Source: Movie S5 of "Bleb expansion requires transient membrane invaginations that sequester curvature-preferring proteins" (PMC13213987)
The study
The authors film blebs, the rounded bulges that form when the plasma membrane detaches from the actin cortex beneath it, in several cultured cell lines. They ask how the membrane and curvature-sensitive proteins are organised while a bleb changes size.

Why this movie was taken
It is part of the description of where FBP17, an F-BAR protein that binds curved membrane, is found during blebbing, here in three dimensions rather than in a single optical plane. The cell is a human HT1080 cell expressing GFP-FBP17 (green, the only channel; there is no separate membrane marker). By the general methods, HT1080 cells were treated with 200 µM CK666 for at least 1 h before bleb imaging. Each frame is a 3D reconstruction from spinning-disk confocal stacks (100× oil objective, 37 °C). Single panel; printed clock from 0 to 120 s, 21 frames, so about 6 s apart. Scale bar 5 µm. The bleb is not marked in the two frames seen. The straight right-hand edge is probably the limit of the reconstructed volume, not a cell border.

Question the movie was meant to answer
How is GFP-FBP17 distributed in three dimensions in a blebbing cell, and does its distribution change over time as the bleb changes shape?

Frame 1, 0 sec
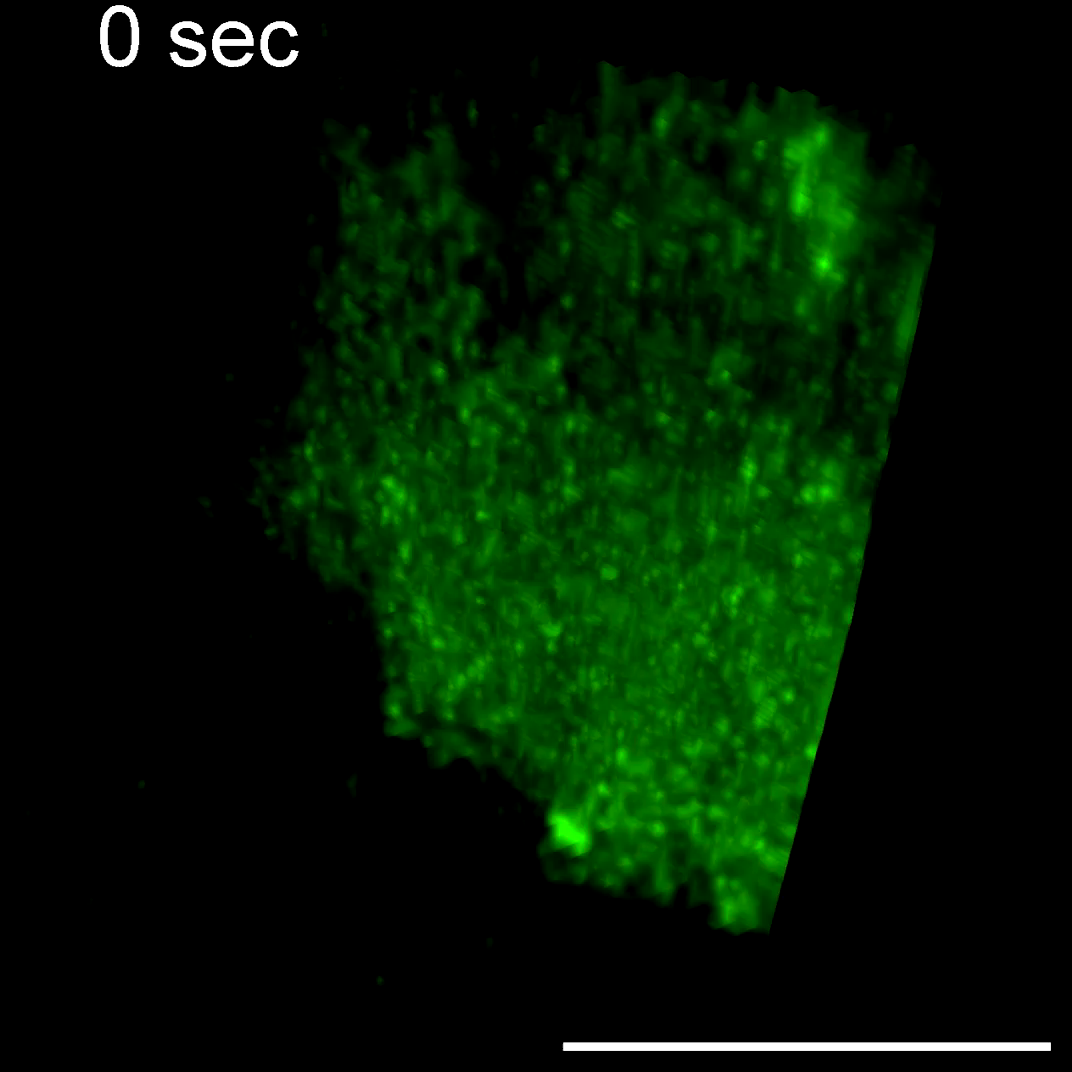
A blebbing HT1080 cell pushes out its plasma membrane where it separates from the actin cortex: myosin-driven pressure inflates the bulge, and a cortex normally reassembles beneath it and pulls it back. FBP17 dimerises into a curved F-BAR module that binds anionic membrane and, in other work, assembles on invaginations and tubules tens of nanometres wide, recruiting N-WASP and dynamin; high membrane tension disfavours this assembly. A bleb's micrometre-scale dome is far too flat to fit that module, so any enrichment there would suggest finer folds or pits in the membrane. CK666 inhibits Arp2/3, which should favour blebs over lamellipodia and limit branched actin assembly downstream of FBP17.

At the start, GFP-FBP17 is spread over the reconstructed part of the cell as many small puncta on a weaker diffuse signal, probably membrane-bound assemblies and a cytosolic or unresolved pool. It is denser over the broad lower region, sparser above, with one compact cluster at the lower margin and a larger patch near the top. These could be strongly curved or folded membrane, but without a membrane marker they could also be locally piled-up membrane. No bleb can be assigned confidently, nor its phase; that needs a change in shape over time.

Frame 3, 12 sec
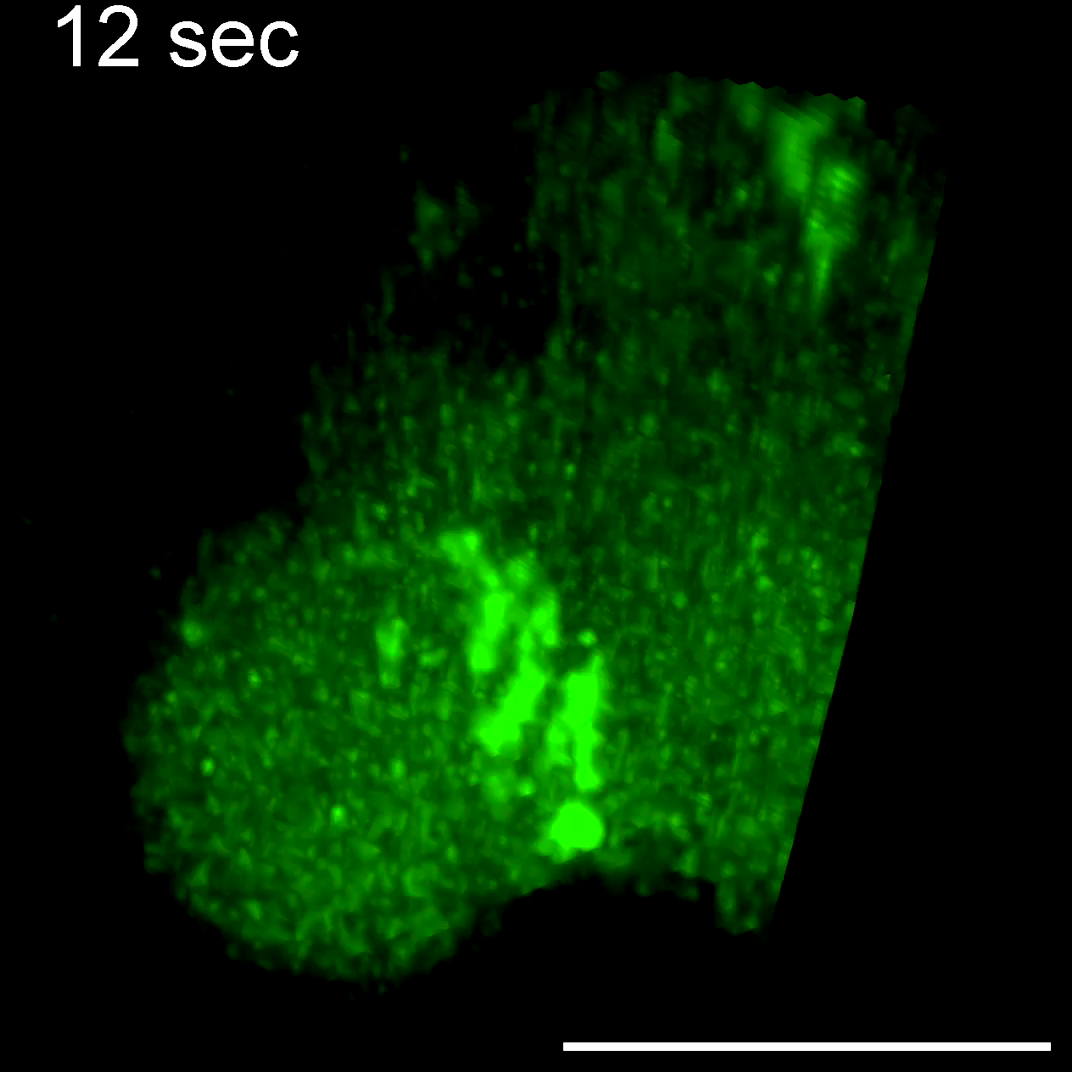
The cell inflates a bleb from its lower margin: cytosolic pressure drives out a rounded dome about 3 µm across by 6 s and nearly 5 µm by 12 s. Meanwhile a faint lobe on the cell's upper side shrinks to a scrap, so one protrusion withdraws as the other fills. Blebbing cells are known to hold their volume, inflation at one site being matched by retraction elsewhere (PMC9337749), which may apply here.

Over the expanding dome GFP-FBP17 stays diffuse and finely punctate, as expected for membrane too gently curved, and perhaps too tense, to hold F-BAR assemblies. It concentrates instead at the base: a short patch at 6 s becomes several elongated bands, forming a broken arc across the neck by 12 s. The cluster present at 0 s stays in place, brightens and now marks one end of the neck.

Such rapid accumulation suggests existing FBP17 binding to newly exposed curvature, probably folds or tubular invaginations where the membrane bends between cell body and bleb; piled-up membrane is the alternative. If CK666 was effective, this enrichment does not need branched actin. Poorer axial resolution may exaggerate the bands' length.

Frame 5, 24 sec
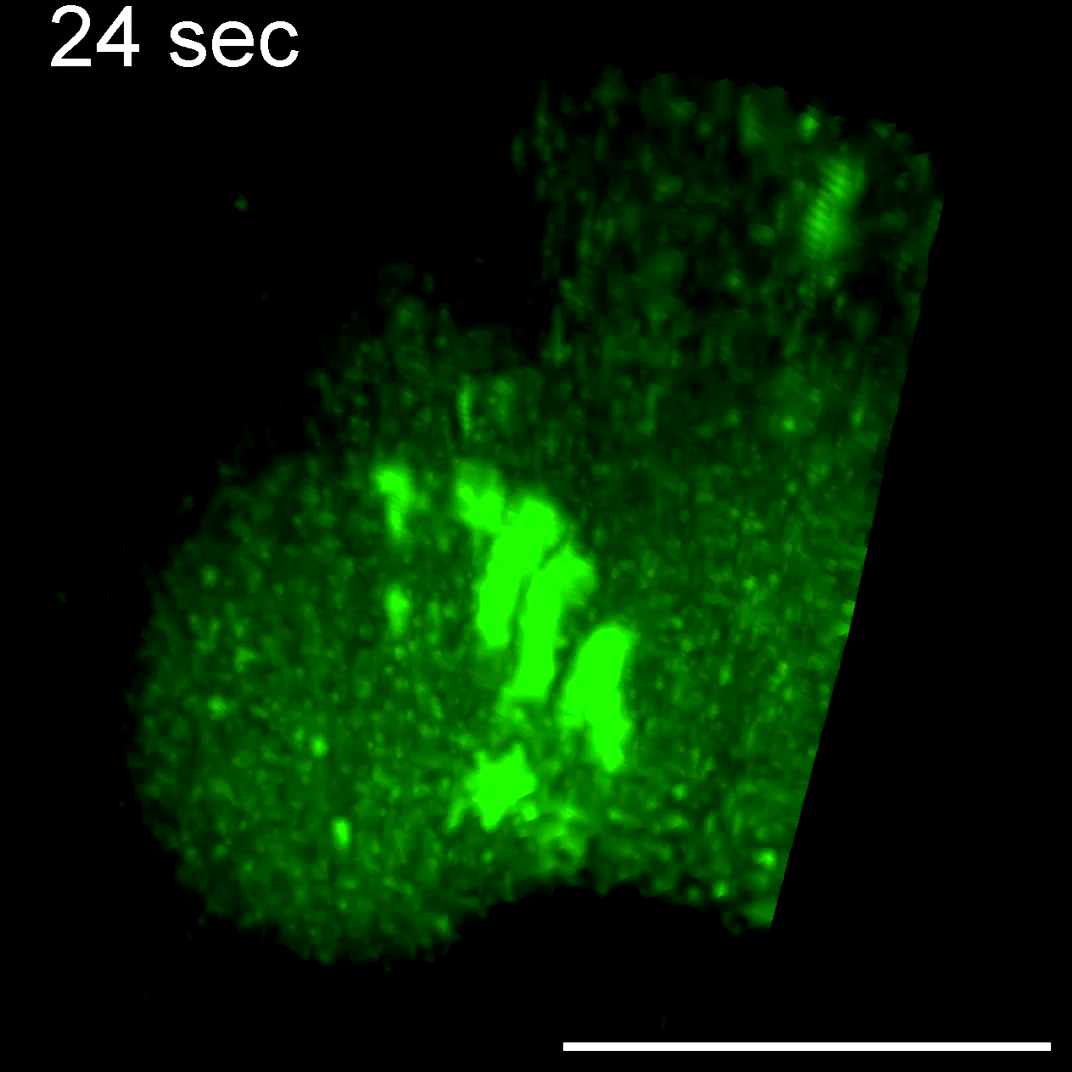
The bleb has stopped growing: its projected area is steady from 12 to 24 s, yet FBP17 keeps accumulating at the neck. By 18 s the thin bands have thickened and partly joined; by 24 s they form a few stout, roughly parallel bands. The bleb is already beginning to lean, its lower flank drawing in by 0.1–0.2 µm while its upper flank pushes out by about 0.3 µm and the cell body stays still. Because the bands arose during inflation and thicken with no net shrinkage, membrane gathered by retraction is unlikely to be their main source. Falling tension as expansion ends may let FBP17 stabilise or deepen folds at the neck, though fold shape is unresolved and the display is saturated.

Not every assembly persists. The cluster present since 0 s survives to 18 s, then largely disperses within 6 s, leaving faint fragments; it was not a lasting neck marker. Beside it, a new cluster appears by 18 s and becomes spiky, perhaps with short tubules. Small spots also form over the bleb's upper side, possibly another part of the neck seen in projection. The rest of the dome remains finely punctate.

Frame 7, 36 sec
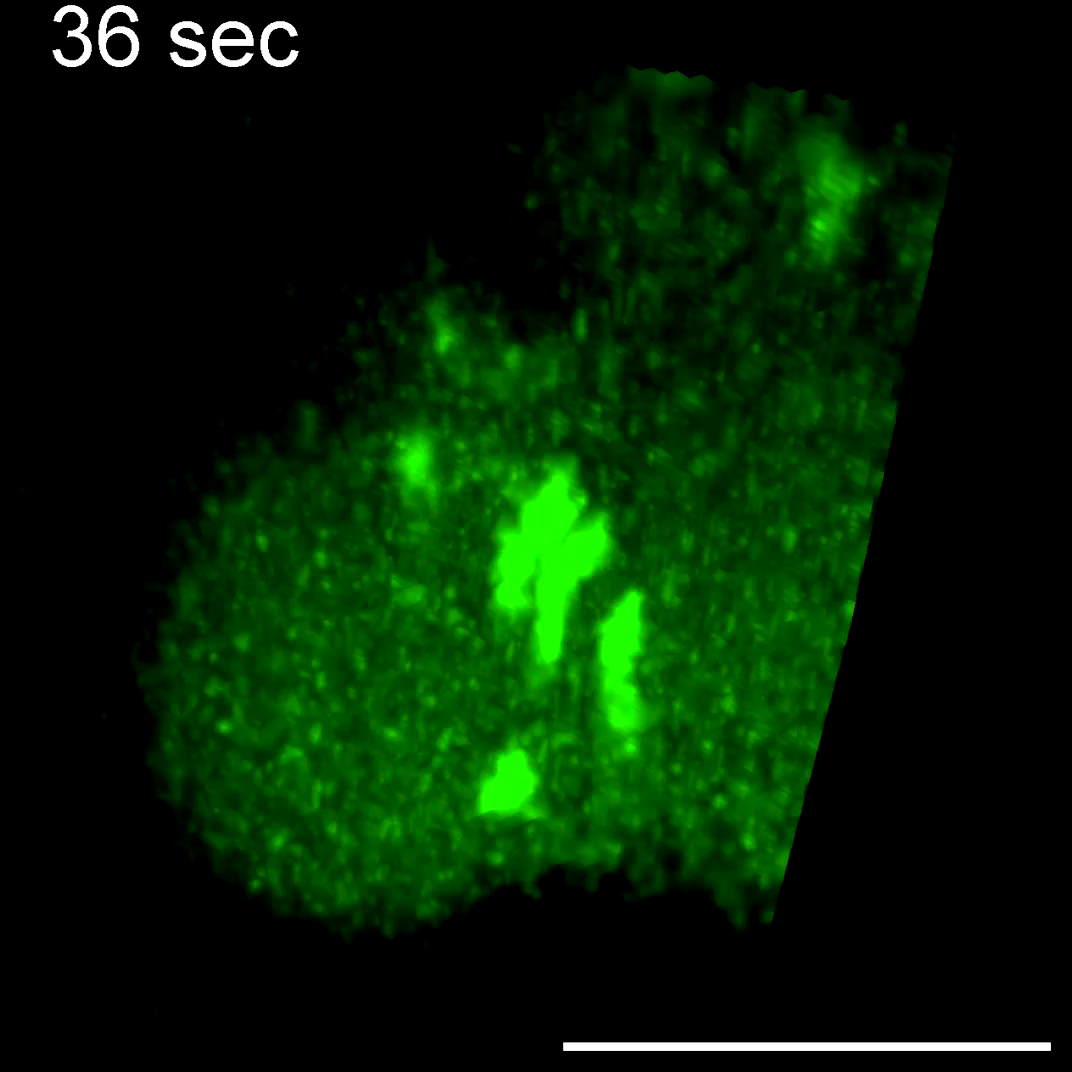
FBP17 begins to leave the neck just as the bleb starts a slow, one-sided retraction. Between 24 and 36 s the lower flank draws in by about 0.3 µm, more than the 0.05–0.15 µm by which the cell body's edge moves, while the tip draws in by about 0.1 µm, the upper side does not retract and the projected area falls by about 6%. Accumulation peaked near 24 s, and loss is quickest at first: by 30 s the bands have narrowed, the patch at the upper end of the arc has mostly faded, and two small spots over the bleb are gone. The spiky cluster has lost its projections and become compact. Loss then slows: by 36 s the two central bands are shorter and have merged further, while the outer band stays slim.

The diffuse, punctate pool on the dome and cell body dims by only about 5%, so bleaching alone is unlikely. Probably the weaker folds flatten or shed FBP17 first, perhaps as a new cortex forms beneath the membrane and begins to pull; scission of tubules is also possible. Neither cortex nor membrane is labelled, and saturation hides changes within the brightest bands.

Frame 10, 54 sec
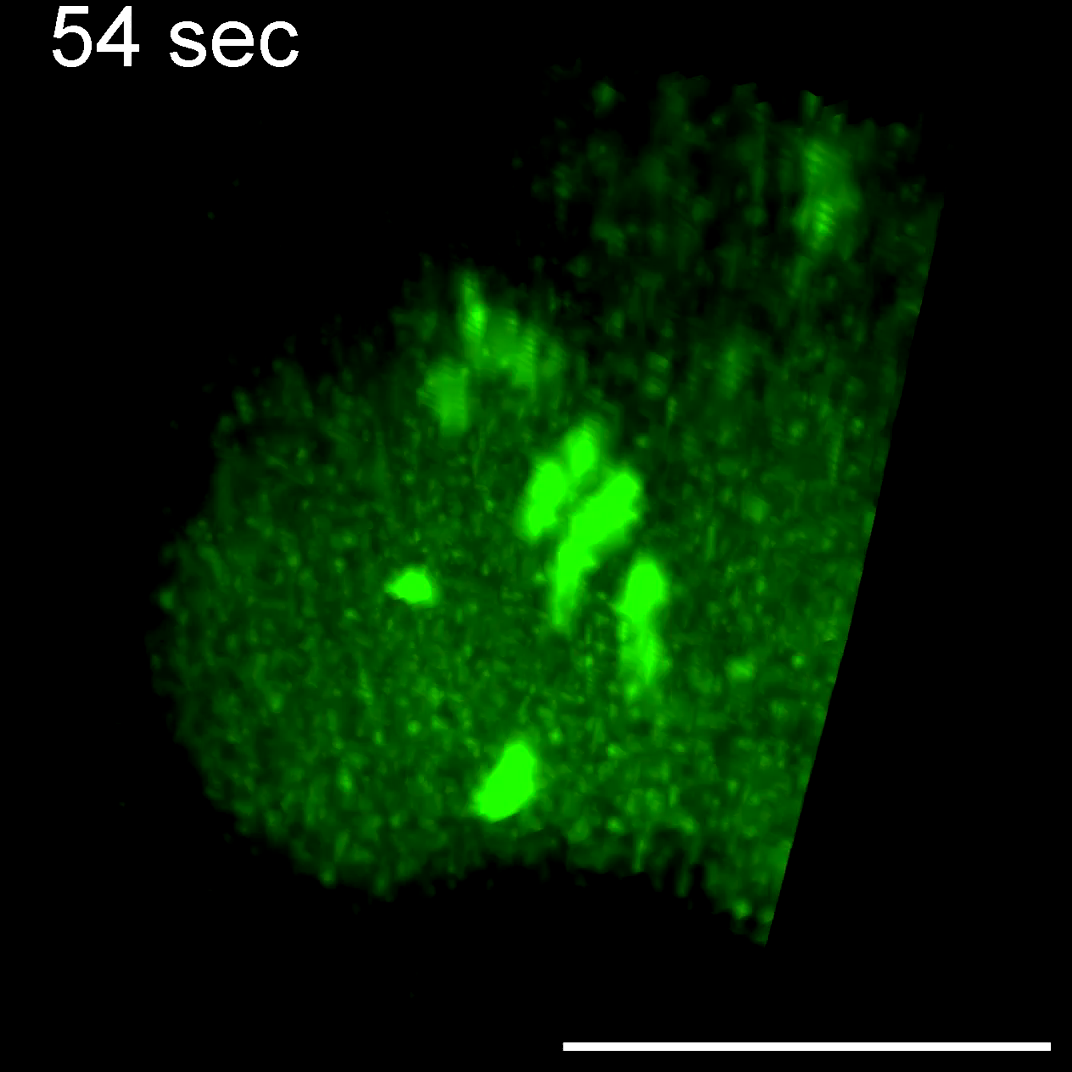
The bleb continues its slow, one-sided retraction: its lower flank draws in by about 0.4 µm, partly shared by the cell body's edge, while its upper shoulder pushes out. FBP17 changes differently round the neck. The central bands part again by 42 s, so their earlier merging was probably overlap in projection; one then splits in two by 54 s, and the outer band fades at its lower end. At the upper neck, however, fresh patches appear by 42 s and spread markedly by 54 s, beside the shoulder that is advancing. The central and outer bands shift about 0.55 µm the same way, whereas the compact cluster at the lower neck stays put. The neck is probably peeling open on its upper side while its lower end is held; tilting could look similar.

FBP17 also assembles over the bleb, more than a micrometre from the bands: a faint streak at 42 s becomes a compact spot by 48 s, larger and brighter at 54 s, without having moved from the neck. In this single view it could lie in a fine pit or fold on the dome, or on another part of the neck seen through it. The surrounding dome stays finely punctate.

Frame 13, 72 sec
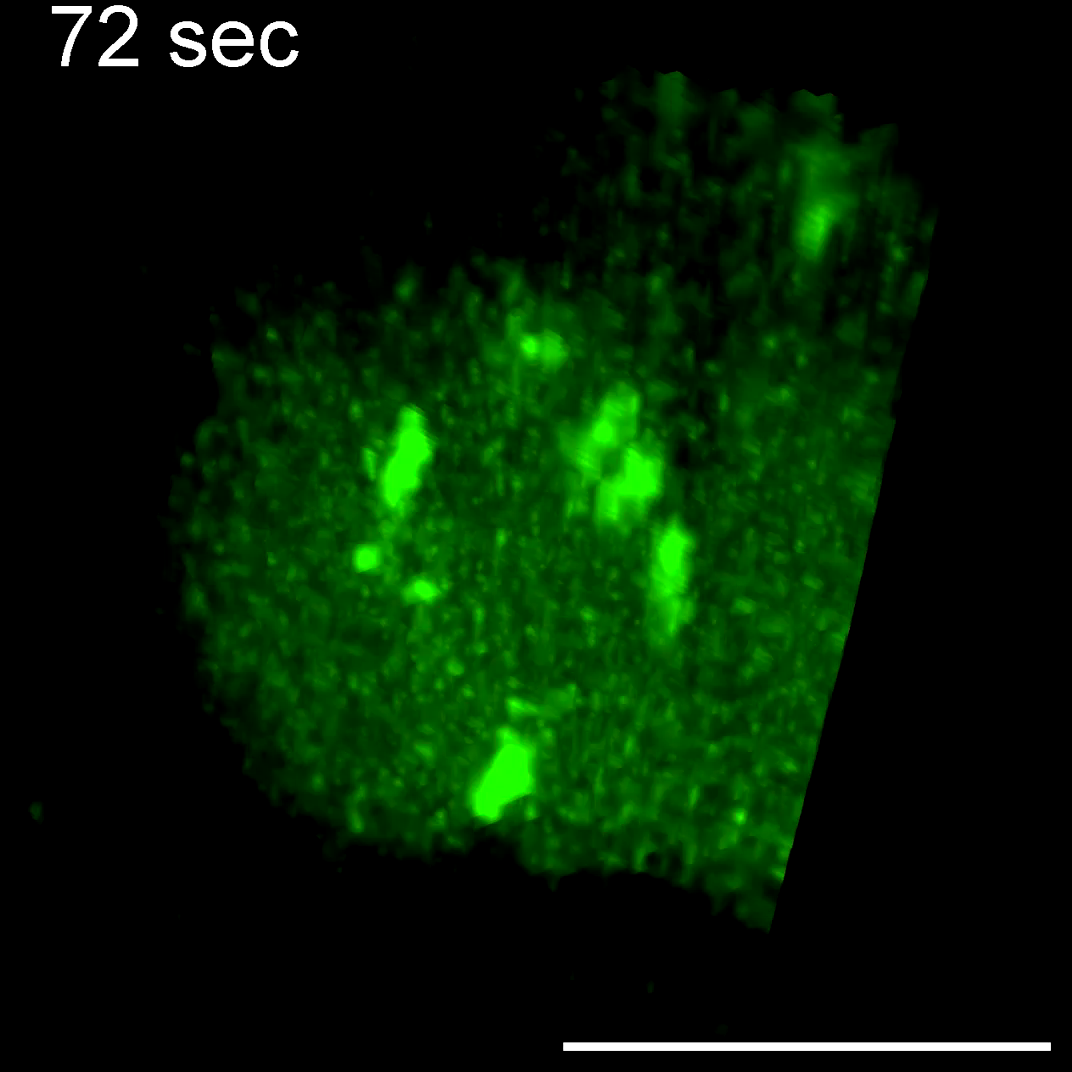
FBP17 is lost from the old neck bands and assembles at fresh sites over the bleb, which shrinks on one side and grows on the other. The spot over the bleb proves transient: it almost vanishes by 60 s, as a faint streak appears nearer the upper shoulder. By 66 s that streak is a bright patch about 1 µm long, and two compact spots lie beside it, one at nearly the old position; all three persist at 72 s. Meanwhile the central neck bands shrink and fragment, the outer band dims, and the upper neck patch, still bright at 60 s, fades to small remnants. The lower cluster persists. Bright new assembly during this loss argues against bleaching and for local turnover.

The lower flank draws in by about another 0.5 µm and the tip by 0.2–0.3 µm, but the upper shoulder extends by over half a micrometre, so the projected area falls only slightly. With the old bands and the lower cluster, the new sites outline a rough loop about 4 by 3 µm. They may therefore mark the other side of the neck, viewed through the bleb, rather than the dome. Alternatively FBP17 binds folds in slack membrane over a rebuilding cortex. Piled-up membrane remains possible.

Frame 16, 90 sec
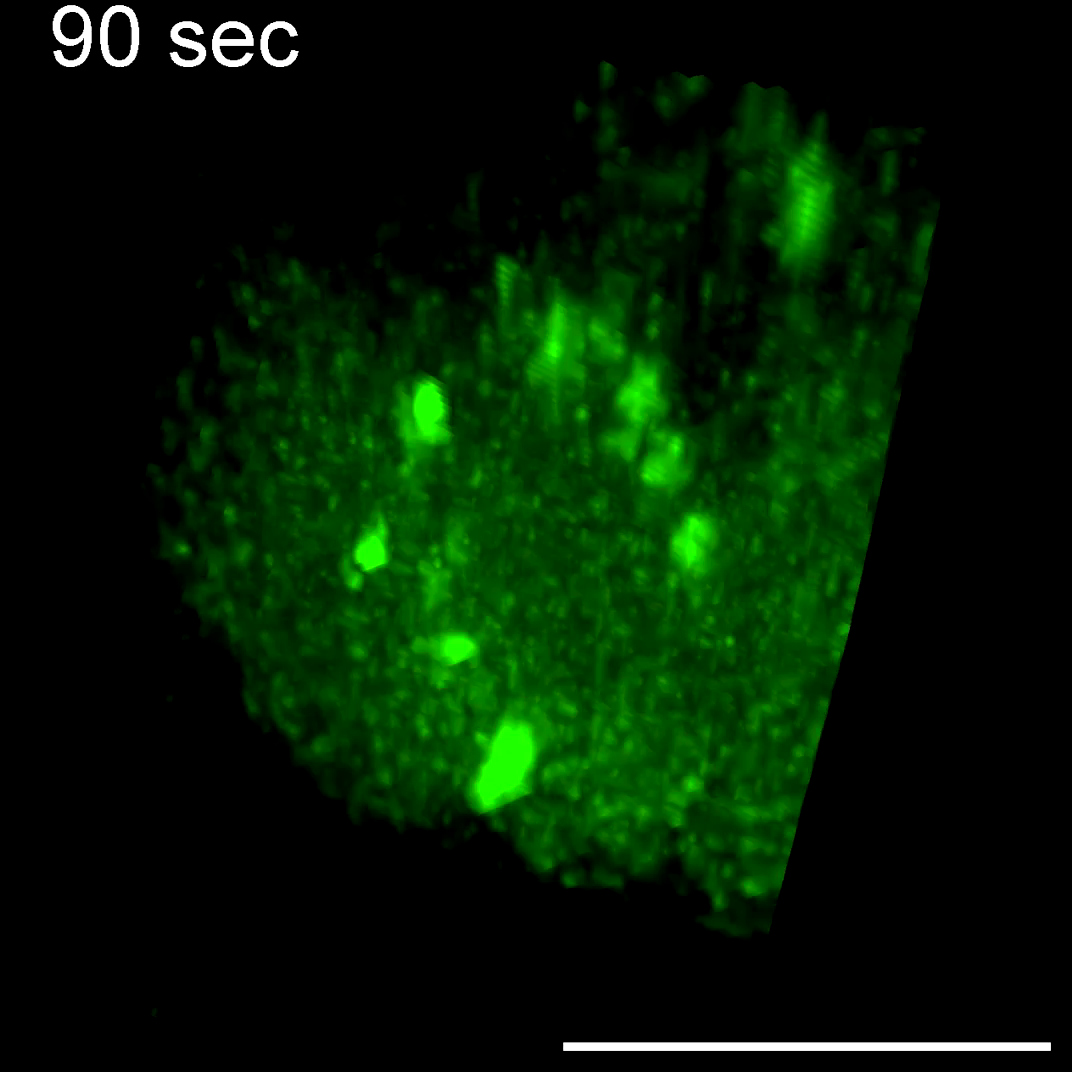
The bleb leans further rather than collapsing: its lower flank draws in by another 0.3–0.4 µm while its tip pushes out slightly and its upper shoulder by about half a micrometre. FBP17 keeps leaving the original bands. The central ones dim and fragment, and the outer band shortens to about half. The loss is not uniform, though: the upper neck patch, nearly gone at 72 s, spreads and brightens by 78 s and then weakens, so FBP17 can reassemble at an old site.

Over the bleb, the shoulder patch shrinks, one compact spot persists, and the other nearly disappears by 78 s. A new spot forms about 0.6 µm nearer the lower cluster by 84 s and lasts to 90 s. These sites and the stable cluster form a second arc opposite the old bands, and together the two arcs close into a beaded ring about 4.2 by 3 µm. The simplest reading is that FBP17 marks the whole circumference of the bleb's base, seen obliquely through the bleb, with each bead turning over separately. Scattered folds over a rebuilding cortex, or the base of a renewed bulge, could also fall on such a curve, since depth cannot be read from one view.

